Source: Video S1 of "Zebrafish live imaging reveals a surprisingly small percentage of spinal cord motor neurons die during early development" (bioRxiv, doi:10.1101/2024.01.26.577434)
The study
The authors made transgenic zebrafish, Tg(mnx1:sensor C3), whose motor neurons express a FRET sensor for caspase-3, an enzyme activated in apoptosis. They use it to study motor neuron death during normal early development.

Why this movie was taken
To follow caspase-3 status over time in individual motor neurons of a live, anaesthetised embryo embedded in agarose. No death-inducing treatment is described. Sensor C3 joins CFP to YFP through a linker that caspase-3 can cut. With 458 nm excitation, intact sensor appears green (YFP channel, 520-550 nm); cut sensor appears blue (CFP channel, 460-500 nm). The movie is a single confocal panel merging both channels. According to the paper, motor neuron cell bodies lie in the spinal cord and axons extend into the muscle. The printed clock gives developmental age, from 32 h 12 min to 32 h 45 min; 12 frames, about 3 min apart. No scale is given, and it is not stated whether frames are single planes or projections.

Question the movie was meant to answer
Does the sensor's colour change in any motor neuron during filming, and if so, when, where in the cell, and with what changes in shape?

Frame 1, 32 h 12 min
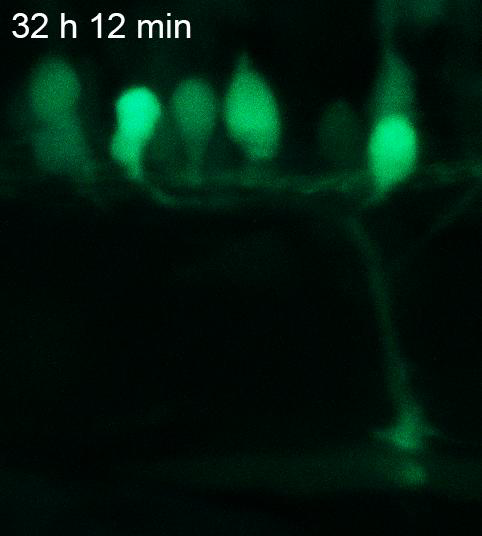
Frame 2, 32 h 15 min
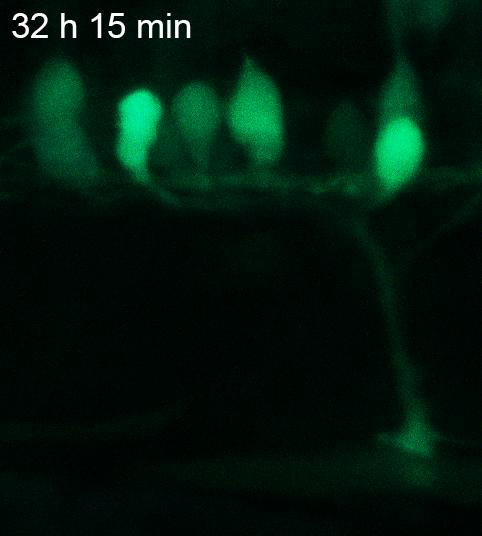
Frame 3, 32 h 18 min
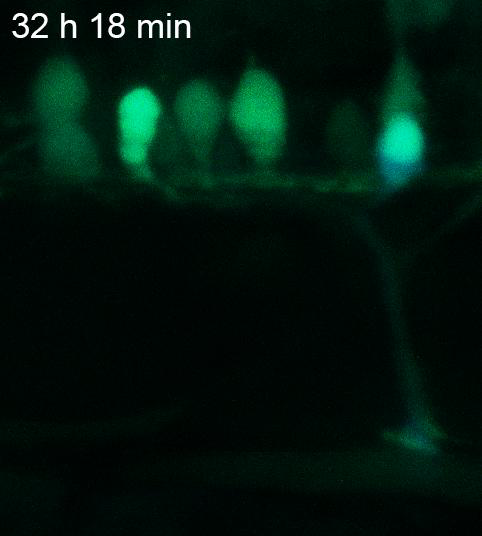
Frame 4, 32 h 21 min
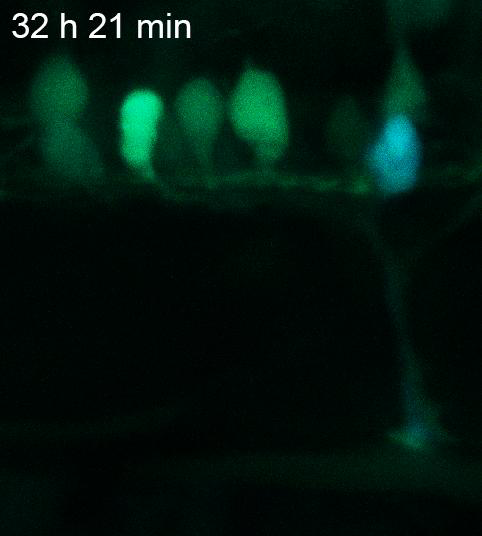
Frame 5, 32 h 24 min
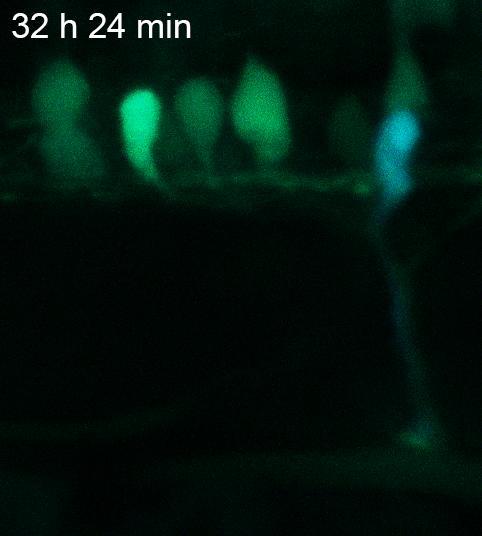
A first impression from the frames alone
Cut-sensor signal is compartmented, with a rounded upper region lagging behind the axon-side base. Seen: at 32 h 18 min the base is CFP-dominated while a rounded, sharply bounded upper region retains strong YFP; by 32 h 21 min that region has switched too. Known: a soluble protein should mix within one cytoplasm in seconds, so a sharp boundary lasting to the moment of acquisition implies a barrier, a steep local activity difference or overlapping cells. Inference: the upper region is probably the nucleus, reached late by active caspase-3 or by cut sensor. It switches when no neighbour does, which argues against overlap with a healthy cell. The evidence is essentially one frame.

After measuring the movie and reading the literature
Dying neuron's probable nucleus changes colour last
In one frame of one dying zebrafish motor neuron, the cell base and lower left edge already show the cut caspase-3 sensor while a round, nucleus-sized region still keeps much of its intact-sensor colour, and three minutes later both match.

The case rests on one neuron in one frame, without a nuclear marker, z-data or fast sampling, so its cause cannot be settled here. Two measurements speak against it. Blue fluorescence alone rises no later in the round region than in the base, and a more-cut rim appears only at the lower left, not on the right or beside the region's middle.

What is seen is nevertheless solid. The motor neuron is green at 32 h 15 min and blue at 32 h 21 min. At 32 h 18 min it is two-toned: the base beside the axon has a blue/green ratio of 0.98, near its final 1.03, while a round upper region stands at 0.77, between 0.57 before and 1.08 after. Three neighbours shift by at most 0.04.

The dull causes were tested. The display compresses bright green, so I compared only pixels of equal green brightness. Before the switch all parts agree (0.47-0.49); in the two-toned frame the upper right is 0.74, the lower left flank 0.94 and the base 0.99; three minutes later they lie within 1.01-1.10. The two channels are aligned to 0.1 pixel. Flank and core differ on the same rows, which a pure scan-line effect would not give, although a switch during a stack could.

The region is roughly 5 by 6 um and round. Soluble sensor should mix through a small soma in about a second (established knowledge), and unanchored CFP-YFP sensors enter nuclei. The best reading, an inference at about 65%, is that the nucleus switches last, within minutes of the cytoplasm. Whether enzyme enters late or sensor exchanges slowly is untested. Two dying cells, or a sealed bleb, remain possible.

The second movie cannot repeat the test: its neuron switches between frames five minutes apart.

All five figures of the paper were viewed. Fig. 3A prints the two-toned cell, but the text says only that cell body and axon started to change colour and concludes that activation was almost simultaneous. A lag of a few minutes within the soma would refine that conclusion without contradicting it.

The nearest paper opened shows a neuron in slice culture with cleaved caspase-3 in cytoplasm but not nucleus. Caspases are also known to loosen the nuclear envelope and to reach nuclei before these fragment. Likely direct precedents could not be read. What is left is one probable live-embryo example of a familiar order of events.

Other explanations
Within-frame or stack timing (about 15%): the switch fell during collection of lines or slices, so earlier ones are still green. For: upper rows have no rim, the boundary's middle is nearly flat; the movie's plane or projection status is unknown. Against: lower left flank and core differ on the same rows (0.92 vs 0.80), which excludes a pure line effect but not slice timing; channels were collected simultaneously.
Two overlapping cells dying about 3 min apart (about 10%). For: bright and dimmer parts later separate as blobs. Against: one smooth outline and shared matched ratio in frame 2; deaths are rare (1.6% at 30 hpf). A healthy overlapping cell is unlikely because the region itself switches by frame 4.
Non-nuclear compartment such as a closing bleb, or a cytoplasmic activity gradient (about 7%): soluble sensor should mix, but a closed-off bleb is not excluded.
Display compression, bleaching or channel shift as full cause (about 3%): tested and not supported.

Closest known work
Nearest opened: PMC4848850 (passages). SCAT3 in cerebellar granule cells resolves nucleus, perikaryon and neurites; one NMDA-treated, transfected cell shows cleaved caspase-3 in cytoplasm but a negative nucleus. Same: neurons, same kind of sensor, compartment difference. Differs: slice culture, and no minute-scale cytoplasm-first switch in the passages read. What would be left as new: only a one-cell, live-embryo, minutes-scale example during natural death.
PMC7184752 (passages): review; caspases raise nuclear envelope permeability and caspase-3 diffuses in. Same mechanism in principle; not a live neuron measurement.
PMC6093910 (passages): caspases reach nuclei shortly before fragmentation; cancer cells, hours-scale.
PMC4883394 (passages): unanchored ECFP-YFP sensor enters nuclei; apoptosis described as starting in cytoplasm.
PMC3503975 (passages): minute-scale spatial lag of caspase-8, not nuclear caspase-3.
PMC11947996 (passages): same sensor in zebrafish muscle; no nuclear lag in passages read.
PMC3103529 (passages): SCAT3 screening with nuclear/cytoplasmic masks; no lag in passages read.
PMC4858816 (search opening only): zebrafish caspase-3 FRET by FLIM-OPT.
Leads only, not read: Takemoto 2003 and Kamada 2005 (cited in PMC4848850), Faleiro and Lazebnik 2000 (from memory). Two guessed ids failed. They may already report the cytoplasm-first order.

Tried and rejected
Bleaching and drift: neighbours changed by 0.01-0.04. Display compression: present above about 205, but the lag stays at matched brightness. Channel misregistration as the source of the one-sided rim: 0.1 px or less, and neighbours show no such rim. Pure raster-line effect: flank and core differ on rows 146-160, though not on rows 130-145. CFP-only timing: went against a lag. Axon tip as a cytoplasmic clock: B/G 0.48 to 0.73 at frame 3, then 0.65 and 0.53, inconsistent in a mixed bundle and not used as support. Repeat in Video S2: too coarse.

